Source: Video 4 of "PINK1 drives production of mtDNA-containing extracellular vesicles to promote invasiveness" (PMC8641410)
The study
The authors work with MDA-MB-231 human breast cancer cells in culture and study the release of extracellular vesicles, mitochondrial material in those vesicles, and whether PINK1, a kinase known to build up on damaged mitochondria, has a part in this.

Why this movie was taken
It is one of four matching movies (control or PINK1 siRNA, each with vehicle or CCCP). This one is labelled "siPINK1 CCCP": PINK1 was targeted by siRNA, and the mitochondrial uncoupler CCCP (10 µM) was added 1 h before imaging. Green is GFP-CD63, marking late endosomes/multivesicular bodies; red is DsRed-mito, marking mitochondria. Single panel, live cells on fibronectin-coated glass, Airyscan confocal at 37°C, the two channels imaged separately. 500 frames, one every 0.59 s, about 5 min in total, displayed at 30 frames/s. No clock or scale bar is visible in the frames supplied.

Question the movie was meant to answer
How do late endosomes and mitochondria move and lie relative to each other over time in CCCP-treated cells given PINK1 siRNA?

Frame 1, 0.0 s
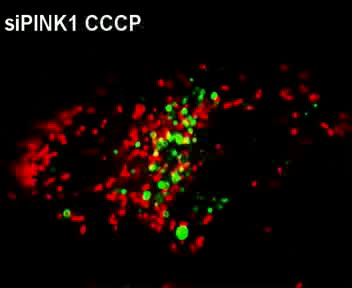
This cancer cell carries two organelle populations that share microtubule tracks: mitochondria, marked by DsRed-mito, and late endosomes/multivesicular bodies, marked by the membrane protein GFP-CD63. Multivesicular bodies hold small internal vesicles that they either send to lysosomes or release as exosomes by fusing with the plasma membrane. CCCP lets protons leak across the mitochondrial inner membrane. In other work, the lost potential stabilises PINK1 on the mitochondrial surface, where it flags damage, and also promotes fission. With PINK1 targeted by siRNA, the movie asks whether stressed mitochondria and late endosomes still meet and move together.

After an hour in CCCP, the mitochondria are mostly short rods and dots. The vehicle-treated cells in the matching movies have longer, branching tubules with or without PINK1 siRNA, so the fragmentation goes with CCCP; the same dose and time fragment the network in osteosarcoma cells (PMC5346411). Most CD63 compartments gather among mitochondria beside a large organelle-poor area, probably the nucleus, as expected near a microtubule-organising centre. Several are rings, with CD63 on the limiting membrane, and one is much larger, perhaps swollen or fused. A dense mitochondrial group at the cell's far end has almost no CD63 compartments nearby. Signals overlap at several spots in the central cluster, but close stacking could produce this as readily as contact or mitochondrial material inside endosomes.

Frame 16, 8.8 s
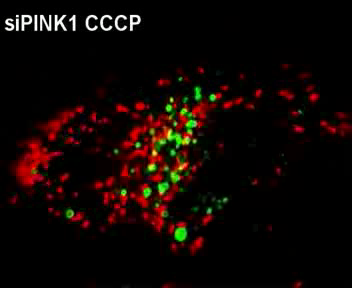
The late endosomes are still being transported despite the uncoupler, but mainly the small ones at the cell's margins. One faint CD63 compartment, just outside the dense mitochondrial group at the far end, shifts mostly between about 3 and 5 s, reaches the group's inner edge, and then creeps on among its mitochondria. Another small one in the opposite arm of the cell ends beside a mitochondrion. Such a burst followed by slow progress suggests motor-driven runs on microtubules, so these cells probably retain enough ATP, perhaps from glycolysis.

The central CD63 compartments and the very large one hold their places, perhaps held by crowding or tethers. Mitochondria mostly jiggle or pivot. The isolated CD63 ring shifts slightly and stays beside its neighbouring mitochondrial fragments, which is compatible with contact but does not prove attachment. PINK1-targeted cells can thus still bring the two organelles close; no mitochondrial fragment is seen entering an endosome.

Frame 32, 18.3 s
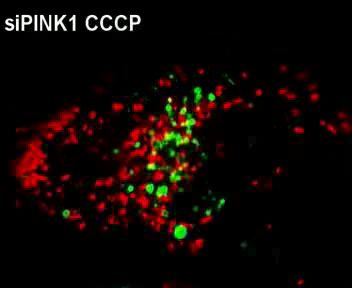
Late endosomes at the edge of the central cluster are now drawing together. One small CD63 compartment beside mitochondria advances in short steps toward its larger neighbours, shifting most between about 12 and 14 s, while two of those neighbours close to near contact. This is probably stop-start motor transport, perhaps dynein-driven if the cluster marks the organising centre. Late endosomes can fuse or exchange material after such approaches, but these outlines stay distinct. Another small CD63 compartment at the upper margin barely moves until about 14 s, then shifts toward a mitochondrion.

The isolated CD63 ring and its adjacent mitochondrial fragment move outward together by a similar small amount. That strengthens the case for a link, but another nearby mitochondrion shifts the same way, so local cytoplasmic or cytoskeletal drift could carry all three. In the opposite arm, the small CD63 compartment leaves the mitochondrion it had reached and is beside the next one by about 11 s, fading after 14 s. The faint compartment inside the far mitochondrial group also fades by the end of the interval. Both probably left focus, and the first passed from one mitochondrion to another rather than staying attached.

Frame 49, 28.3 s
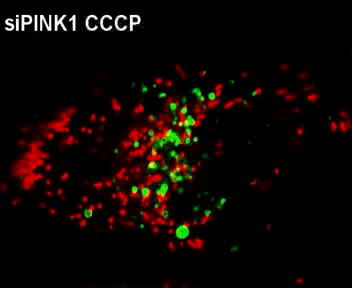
The isolated CD63 ring now makes a real transport run. It travels inward from about 18 to 22 s, covering several of its own diameters, slows by about 24 s, then slips partway back sideways and stops near other small mitochondrial fragments. A fast directed run followed by a stall suggests a microtubule motor, probably dynein if the central cluster marks the organising centre, with the later slip perhaps reflecting a track change or opposing motors. The mitochondrial fragment that had shifted with it stays behind, so any link was not strong enough to resist the run, and shared drift now better explains their earlier joint movement.

At the cluster edge, the middle of three CD63 compartments moves away from its large neighbour toward the small one, so their close approach did not end in fusion. Along the upper margin, small CD63 compartments change position, and one lies against a mitochondrion at 28 s. The very large endosome and central cluster barely move. Late endosomes thus appear to meet successive mitochondria rather than stay paired.

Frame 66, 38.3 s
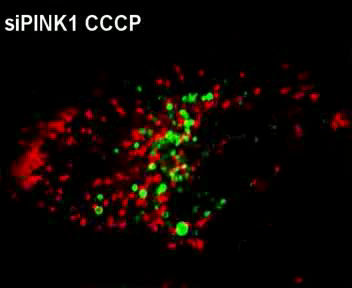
Late endosomes are now travelling in opposite directions in the same part of the cell. A small CD63 compartment appears to leave the edge of the central cluster and run outward between about 33 and 36.6 s, stopping close to the isolated CD63 ring. The ring stays nearly still until about 35 s, then resumes its inward course, moving most after 36.6 s. Kinesin probably drives the outward run and dynein the inward one. The two compartments remain separate, and the overlap of the ring with a mitochondrial fragment could be stacking, or movement between the two channel exposures, rather than uptake.

At the upper margin, the small CD63 compartment that lay against a mitochondrion separates from it by about 32 s, supporting brief encounters over stable pairing. Mitochondria at the tip of the opposite arm draw into a tighter clump. This is probably clustering, since depolarisation generally blocks inner-membrane fusion. The central cluster still largely holds its place.

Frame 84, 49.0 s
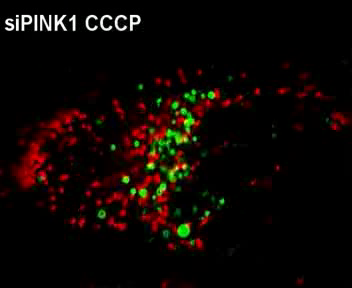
Late endosome traffic in this cell is reversible as well as stop-start. The small CD63 compartment that had run out to the isolated ring apparently turns back, travelling inward until about 43.7 s and then slowing against mitochondria near the central cluster. A second leaves the cluster's outer edge by 40 s, dithers until about 46.6 s, then runs on outward and is close to the far mitochondrial group by 49 s. Opposing kinesin and dynein on one endosome would probably explain such reversals and pauses, so transport continues despite CCCP; purified opposing motors on one vesicle are enough to produce them (PMC10662051).

The isolated ring advances slightly, stalls and slips back a little. It has lost the strong overlap seen at 38 s, which favours stacking for that episode, but a faint DsRed signal still moves with it, unlike in the larger, brighter endosome. Mitochondrial material in or on the ring is therefore possible, though a signal this weak is not decisive. The returning compartment now shows overlap, equally ambiguous.

At the cluster edge, one CD63 body elongates and resolves into two touching compartments by 43.7 s, either by fission or as stacked neighbours sliding apart. Fainter CD63 signal also reappears beside the opposite arm's tip.

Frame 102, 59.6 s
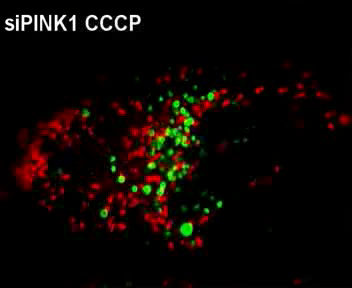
Kinesin-type outward transport probably dominates this interval, as late endosomes leave the crowded centre and reach mitochondria farther out. The CD63 compartment that had just run out toward the far mitochondrial group continues outward until about 54 s, then stays against the group's edge for the remaining 5 s. Running and then stopping there suggests capture or the end of a track, though contact remains unproven.

Another CD63 compartment leaves mitochondria at the central cluster's outer edge after about 50 s and travels obliquely outward at a fairly steady pace, briefly overlapping a fragment near 54 s and carrying on past it. It ends close to a small CD63 compartment that has sat just outside the cluster since the recording began, but they remain separate.

The compartment that returned to the cluster keeps its mitochondrial overlap while drifting slightly outward. This persistence makes attachment or internal material more plausible, but stacking remains possible. The isolated ring shifts inward late and touches a fragment. At the opposite arm's tip, the mitochondrial clump resolves into a large round body and smaller pieces, perhaps uncoupler-related rounding or simply rearrangement.

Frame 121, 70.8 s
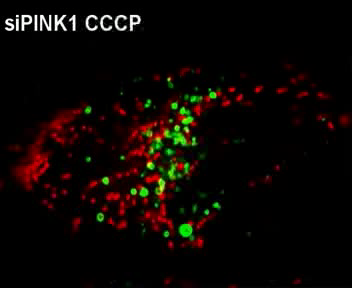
Late endosomes that had gathered outside the central cluster now disperse, so meeting did not join them. Two small CD63 compartments come side by side by about 65 s, then part. One runs inward after 67 s, while its fainter partner drifts outward and is probably the dot seen farther out at 70.8 s. Different balances of kinesin and dynein could send such neighbours opposite ways.

The compartment that had kept mitochondrial overlap moves outward, fastest before about 63 s, then slows beside a row of mitochondrial fragments. Its overlap fades as it leaves, which favours stacking over a mitochondrial cargo, though a weak internal signal cannot be excluded. The isolated ring steps outward between 65 and 67 s and partly rebounds, as if briefly pulled against a tether or opposing motor.

The CD63 compartment at the far mitochondrial group shifts only slightly, making this a longer-lasting association than most. Another reaches a mitochondrion at the upper margin by 70.8 s. The very large endosome stays put.

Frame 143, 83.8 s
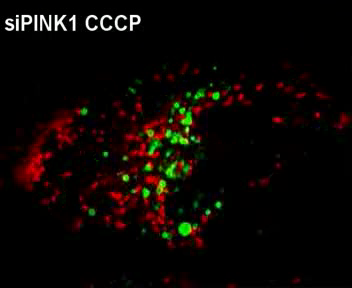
Late endosomes keep reversing direction independently of their neighbours. The compartment that had run out to the row of mitochondrial fragments turns back, moving inward along that row by about 73 s. It then stalls with a slight slip and advances again after 77 s. Running along mitochondria suggests that both organelles lie on the same microtubule bundle, so such proximity needs no physical link. A small CD63 compartment farther out barely moves from 73 to 81 s, then jumps inward by several of its own diameters, probably on dynein.

Meanwhile the isolated ring holds still until about 75 s, then moves outward toward other mitochondrial fragments. Its lumen becomes less distinct, probably because it tilts or leaves focus. The compartment at the far mitochondrial group shifts outward by 77 s and partly rebounds, staying at the group's edge. This supports tethering or confinement there, whereas the upper-margin encounter seen at 70.8 s has ended. The central cluster and the very large endosome largely stay put.

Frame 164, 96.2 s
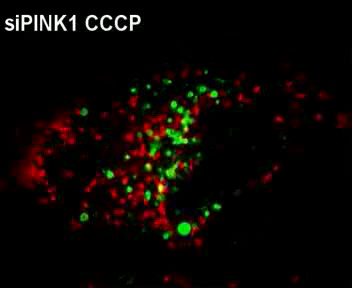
Outward runs return among the late endosomes and bring separate compartments together again. A bright CD63 compartment beside the inner row of mitochondrial fragments drifts outward from about 86 s and moves faster after 92 s, while a smaller, fainter one converges on it. They touch by 96.2 s. Fusion could follow, but earlier meetings ended in separation and the two signals remain partly distinct.

The isolated ring slips slightly inward until about 92 s, then runs outward and stops near a mitochondrial fragment, probably as kinesin prevails. Its lumen is distinct again from 86 s, so its blurring was a focus or tilt effect rather than lost structure.

At the cluster edge, two CD63 rings slide apart until about 88 s, then overlap again by 92 s, one ending with strong mitochondrial overlap. They lie against a column of mitochondria, so stacking remains as likely as uptake. The compartment at the far mitochondrial group stays put, further supporting tethering or confinement.

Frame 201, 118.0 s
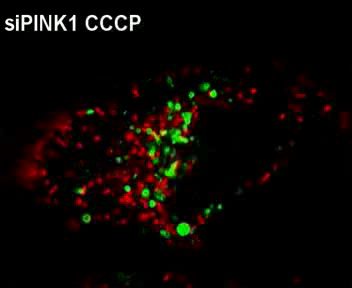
Late endosomes continue running outward, and their contacts with mitochondria mostly prove short. The bright CD63 compartment that had met a fainter partner keeps moving outward until about 107 s, fading as it goes, and is lost by about 112 s. It probably left focus gradually; an ordinary GFP tag need not flash on fusion with the plasma membrane as the pH-sensitive tetraspanin reporters do (PMC5839777), so secretion cannot be ruled out. A different, faint CD63 compartment runs outward along the mitochondrial row from about 103 s, brightens at the row's outer bend by 112.7 s, and overlaps mitochondria there as it moves on to 118 s. A third small compartment appears beyond the row at 108 s and runs back inward within 4 s, so traffic passes both ways.

At the cluster edge, the strong mitochondrial overlap lasts until 99.7 s but is gone by 103 s, leaving separate CD63 rings beside the mitochondrial column, which favours stacking. A new elongated overlap higher in the cluster persists from about 107 s, so closer association is possible there.

The compartment at the far group dims sharply at 98.5 s but never quite vanishes; a faint signal stays against the same fragment until it brightens from about 107 s and lengthens. The same endosome probably dipped out of focus and returned, which keeps tethering plausible. The isolated ring stalls after about 103 s.

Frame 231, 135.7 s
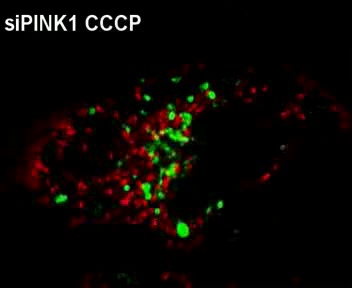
The isolated CD63 ring disappears from view almost at once. It takes a small step inward by 129.8 s while still bright, and by 130.4 s only about a quarter of its signal remains, as a dim trace slightly farther along the same inward path. A motor-driven run out of the thin optical section explains this best, since the trace keeps moving and no CD63 spreads from the spot. Fusion with the plasma membrane cannot be excluded from this one focal plane.

Another late endosome completes a long outward run without carrying visible mitochondrial material. The CD63 compartment at the row's outer bend loses its mitochondrial overlap by about 120 s, the fragment staying behind, which weakens any reading of the 118 s overlap as cargo. It continues toward the cell edge until about 130 s, slows, then slips back slightly. Kinesin probably powers the run; its brightening near 122 s could reflect a return to focus or addition of another endosome.

At the cluster edge, two CD63 compartments converge and touch from about 130 s. The lower one's mitochondrial overlap is gone by 132.7 s, and the pair's two-lobed outline suggests docking or stacking, not completed fusion. A CD63 ring beside the very large endosome closes on a smaller neighbour and moves toward the cluster after about 130 s. The elongated compartment at the far group stays between mitochondrial fragments, and the upper-cluster overlap that began near 107 s persists until about 133 s, then shrinks.

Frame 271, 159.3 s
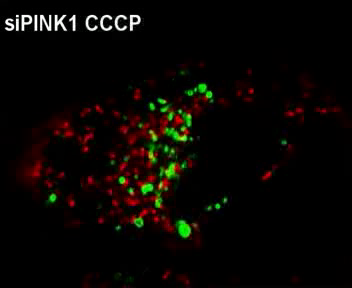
Late endosomes move in and out of the optical section abruptly here, so their comings and goings need care. A large CD63 ring with a clear lumen appears below the cluster within 0.6 s at 149.9 s, then shifts little; its lumen shows no obvious mitochondrial signal. A dim CD63 signal brightens close to where the isolated ring was lost, from 144 to 152.8 s, and then drops out as suddenly. This is probably that ring lying just out of focus, which argues against its having been secreted.

The two touching CD63 compartments at the cluster edge draw slightly apart around 143 to 145 s, close again by 147.5 s, and after about 155 s swing round as one body. Returning to contact and pivoting as a unit favour docking or partial fusion over chance stacking, though the shape stays elongated, so complete fusion is not shown.

Elsewhere, exchange continues. The compartment lodged between fragments at the far mitochondrial group is gone by 139.8 s while the fragments remain, so that association was temporary. A CD63 compartment at the upper cluster's outer side stretches into a rod by 141.6 s, rounds up by 147 s, then fades. Beside the nucleus, one CD63 body resolves into two by 141 s, by fission or by neighbours sliding apart. Another compartment runs inward from about 136 s and reaches the inner mitochondrial fragments by 139 s.

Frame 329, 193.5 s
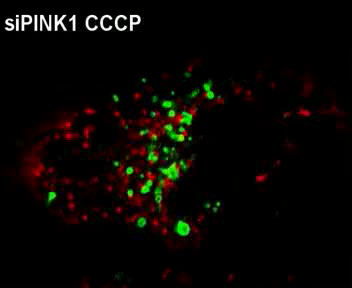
Late endosomes here can stay docked for tens of seconds without merging. The paired CD63 compartments at the cluster edge turn through several orientations, yet still show two lobes at 193.5 s, over a minute after they met. That favours tethering over the partial fusion raised earlier. Higher in the cluster, other CD63 compartments bunch by 176.4 s but are distinct rings again by 187.6 s. The very large endosome keeps its place, but small lobes shift round its rim, as if small compartments or short tubules were docked on it.

Transport remains bidirectional. A CD63 compartment near the inner mitochondrial fragments drifts outward until about 170 s, then curves back inward until 187.6 s and slips slightly. Across the nucleus, another advances by 176.4 s, pauses, and overlaps a mitochondrion by 193.5 s. One overlapping signal in the upper cluster shifts outward by 187.6 s but loses most of its mitochondrial component by 193.5 s, again favouring passing contact over cargo. Another there, on the side facing the nucleus, keeps its overlap throughout.

The cell-edge compartment stays put and ends teardrop-shaped, perhaps pulled by a motor against a tether. The ring below the cluster also barely moves; its lumen appears and disappears, probably with focus.

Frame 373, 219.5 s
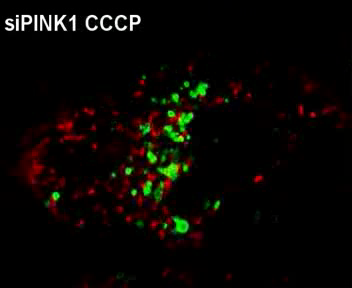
Late endosomes are regrouping, and one mitochondrial overlap lasts longer than most. In the upper cluster, a CD63 compartment on the side facing the nucleus keeps its mitochondrial signal throughout these 26 s while barely moving, and the same spot has shown strong overlap since about 142 s. Stable contact or enclosed material is therefore more plausible here, but immobile stacked neighbours would look the same.

The docked pair at the cluster edge appears as one compact body at 206.5 s and 215.3 s but elongates again after each. Tumbling end-on explains this better than fusion, although a fused, flexible endosome remains possible. The teardrop at the cell edge rounds up, moves inward and resolves by 206.5 s into a bright and a fainter compartment, which later lie apart beside mitochondria, either by fission or as separating neighbours. Along the upper margin, several CD63 compartments bunch together, and a small one appears near the very large endosome.

A mitochondrion near the far group becomes a long rod after 210.6 s. Stretching or end-to-end alignment is likelier than fusion, given CCCP.

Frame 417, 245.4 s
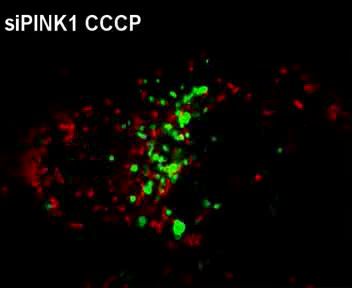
The two late endosomes that parted at the cell edge now take separate paths. The brighter CD63 compartment leaves its mitochondrial neighbours with a quick run between about 223 and 225 s, pauses until about 238 s, hops again by 240 s, then fades and is lost at 245.4 s, probably leaving focus. Dynein is a likely motor if its path leads toward the organising centre. Its fainter partner remains beside mitochondria. The single spot nearer the cluster at 245.4 s is a different, smaller CD63 compartment that has been visible all along and is now moving inward.

A CD63 body on the cluster's outer side lengthens from 228 s, stretches into a thin strand at 241.3 s and resolves into smaller pieces by 245.4 s. Nearby, another CD63 body puts out a thin process from about 242 s. Motor-pulled tubulation and fission could explain these shapes, but so could aligned neighbours separating.

The docked pair stretches, its lower lobe overlapping mitochondria from about 236 to 243 s, before drawing back together, while upper-margin compartments separate and regroup. The upper-cluster mitochondrial overlap has now persisted for about 100 s, strengthening the case for stable association without proving uptake. Near the far group, the long mitochondrial rod shortens and gives way to a hooked arrangement, which fits rearrangement better than fusion.

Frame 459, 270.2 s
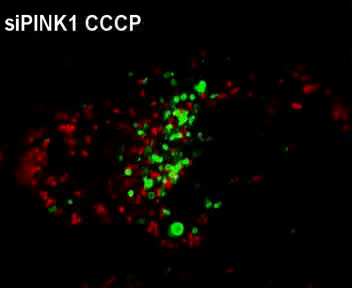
Inward transport near the end of the recording still delivers late endosomes to the crowded centre. The small CD63 spot seen at 245.4 s moves inward until about 248 s, then dims and waits just outside the cluster. A brighter CD63 compartment comes into view from about 260 s, close to where the earlier traveller was lost and perhaps that one returning to focus, and runs inward to lie near the waiting spot by about 266 to 267 s, probably on dynein. Both are faint at 270.2 s, so neither docking nor fusion is established.

At the upper margin, an elongated CD63 assembly resolves after 253.7 s into a compact body and separate small rings, showing that much of it was adjoining compartments. The thin process on a cluster endosome detaches as a short rod by about 253 s and is gone by 258 s, consistent with tubule fission or a passing neighbour. The very large endosome becomes rounder, but a small CD63 ring remains against its lower side, so the two are probably docked. The cluster-edge pair stays compact for longer than before, making fusion more plausible, but is lumpy again at 270.2 s.

The upper-cluster mitochondrial overlap persists without clear weakening. Near the far group, the mitochondrial hook resolves into a short rod and fragments, supporting rearrangement rather than a fused network.

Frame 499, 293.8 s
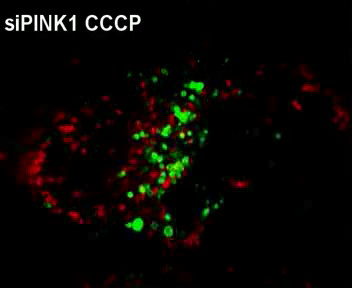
The very large late endosome finally moves, so the crowding or tethers suggested earlier did not hold it permanently. It stays put until 279.7 s, then travels along the cell's lower margin toward the far mitochondrial side by roughly three of its own diameters, fastest before about 285 s and slowing by 290 s. A pointed tip appears at its leading edge at 280.2 s, just as the run begins, probably membrane pulled by motors on a microtubule, though a small docked compartment could look the same. The small CD63 ring docked on its lower side swings to the rear and is towed along until about 292 s, when it is left behind; late endosomes can therefore be carried as linked cargo. No mitochondrion visibly travels with them. Another CD63 ring appears near the vacated place by 290 s.

The docked pair looks compact at 274 s, but by 282 s a single smaller body, about half as bright in total, and a separate small one lie near its position, suggesting separation or loss of focus rather than stable fusion. In the upper cluster, the compartment with mitochondrial overlap stays nearly still. As the recording ends, most encounters have thus been brief with a few persistent overlaps, and uptake remains unproven.

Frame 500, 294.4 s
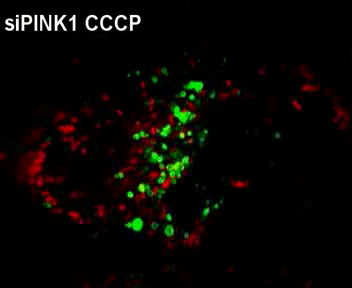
The system barely changes in the single 0.6 s step that ends the recording, so crowded late endosomes stay put while a few small ones keep moving. A CD63 compartment on the outer side of the central cluster, touching a mitochondrial fragment at 293.8 s, slips slightly outward and shows two lobes, with less mitochondrial overlap at its edge. This fits another passing contact, although part of that overlap could come from movement between the two channel exposures. The lobes may be two docked endosomes or one being stretched. A small CD63 compartment beside mitochondria at the lower margin, faintly visible there a few seconds earlier, shows again, probably through a focus change.

The very large endosome keeps its pointed tip and has effectively paused, so that tip is more than a momentary distortion, and the small ring it had towed stays behind it. The upper-cluster compartment retains its mitochondrial signal. In this PINK1 siRNA-treated cell, then, the organelles still meet under CCCP, but uptake remains unproven. The single control cell in each matching movie is too little to assign any effect to PINK1.

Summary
Late endosomes in this CCCP-treated cell shuttle in both directions, probably on microtubules powered by kinesin and dynein, among short, fragmented mitochondria. Both vehicle-treated cells in the matching movies have longer tubules and both CCCP cells have fragments, so fragmentation goes with CCCP rather than with PINK1 siRNA. CD63 compartments concentrate beside the nucleus, while a dense mitochondrial group at the far end has few. The isolated CD63 ring runs inward at 19 to 24 s, leaving its mitochondrial neighbour, later reverses repeatedly, and drops out of view within 0.6 s at 130 s, probably by leaving focus. Other compartments run outward at 46 to 59 s and return along mitochondria by about 73 s. One nears the cell edge by 130 s, its mitochondrial overlap already lost. Two cluster-edge endosomes meet at about 130 s, part slightly near 144 s, rejoin and stay together until about 276 s without proven fusion. Edge compartments separate by 206.5 s, and one runs inward from about 223 s. The very large endosome holds its place until 279.7 s, then travels along the lower margin, towing a small docked CD63 ring. Continued runs suggest enough ATP remains, perhaps from glycolysis. No mitochondrial fragment is seen entering an endosome, and no secretion event is identifiable.

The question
The movie answers the question partly. Late endosomes intermingle with mitochondria centrally and visit peripheral ones, but most move independently and their encounters are brief: the ring leaves its neighbour at 19 to 24 s, an overlap fades between 59.6 and 70.8 s, and strong cluster-edge overlap at 96.2 s disappears by 103 s. Across the movie, about a quarter of CD63 spots lie on bright mitochondrial signal, no more than at positions shifted a short distance away, so crowding accounts for much of the overlap. Two cases stand out. One upper-cluster overlap persists from about 142 s to the end with hardly any movement. The isolated ring also carries a weak DsRed signal through its runs, which fades faster than the mitochondria do. Stacking, sequential channel exposure, focus loss and video compression prevent distinguishing contact from enclosed material, and DsRed signal falls by about half in the first three minutes. The siRNA control with CCCP also shows late endosomes running among fragments. One cell per condition, without shown knockdown efficiency, cannot reveal PINK1's effect.

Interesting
1. The very large endosome starts moving abruptly at 280 s, and its pointed tip appears at the same moment, while a small docked CD63 ring is towed behind until about 292 s. A tether may have released, or motors may have engaged and pulled out membrane. The movement and towing are clear, the mechanism a guess. Fast volumetric imaging with labelled microtubules, plus acute kinesin or dynein inhibition, could test it.

2. Two cluster-edge endosomes stay close for over two minutes, pivoting together and repeatedly showing two lobes, even after a brief gap near 144 s and a compact phase from about 246 s. By 282 s about half the compact body's CD63 signal is gone from that spot. Tethering may outlast, or fail to lead to, fusion. I am moderately confident of docking, less of their identity when compact. Photoactivated CD63 and a separate lumenal tracer would reveal membrane or content mixing, and HOPS depletion would test tethering.

3. Mitochondria mostly jiggle while some neighbouring endosomes run long distances: long shifts over 10 s are two to three times commoner among CD63 tracks. The same contrast appears in the vehicle-treated cells, so it does not require depolarisation. Mitochondria may be anchored or lack active motors, rather than the whole cell lacking ATP. The contrast is clear, the cause uncertain. Tracking both organelles before and after CCCP, with an ATP sensor and Miro1 or motor-adaptor manipulation, could separate these explanations.

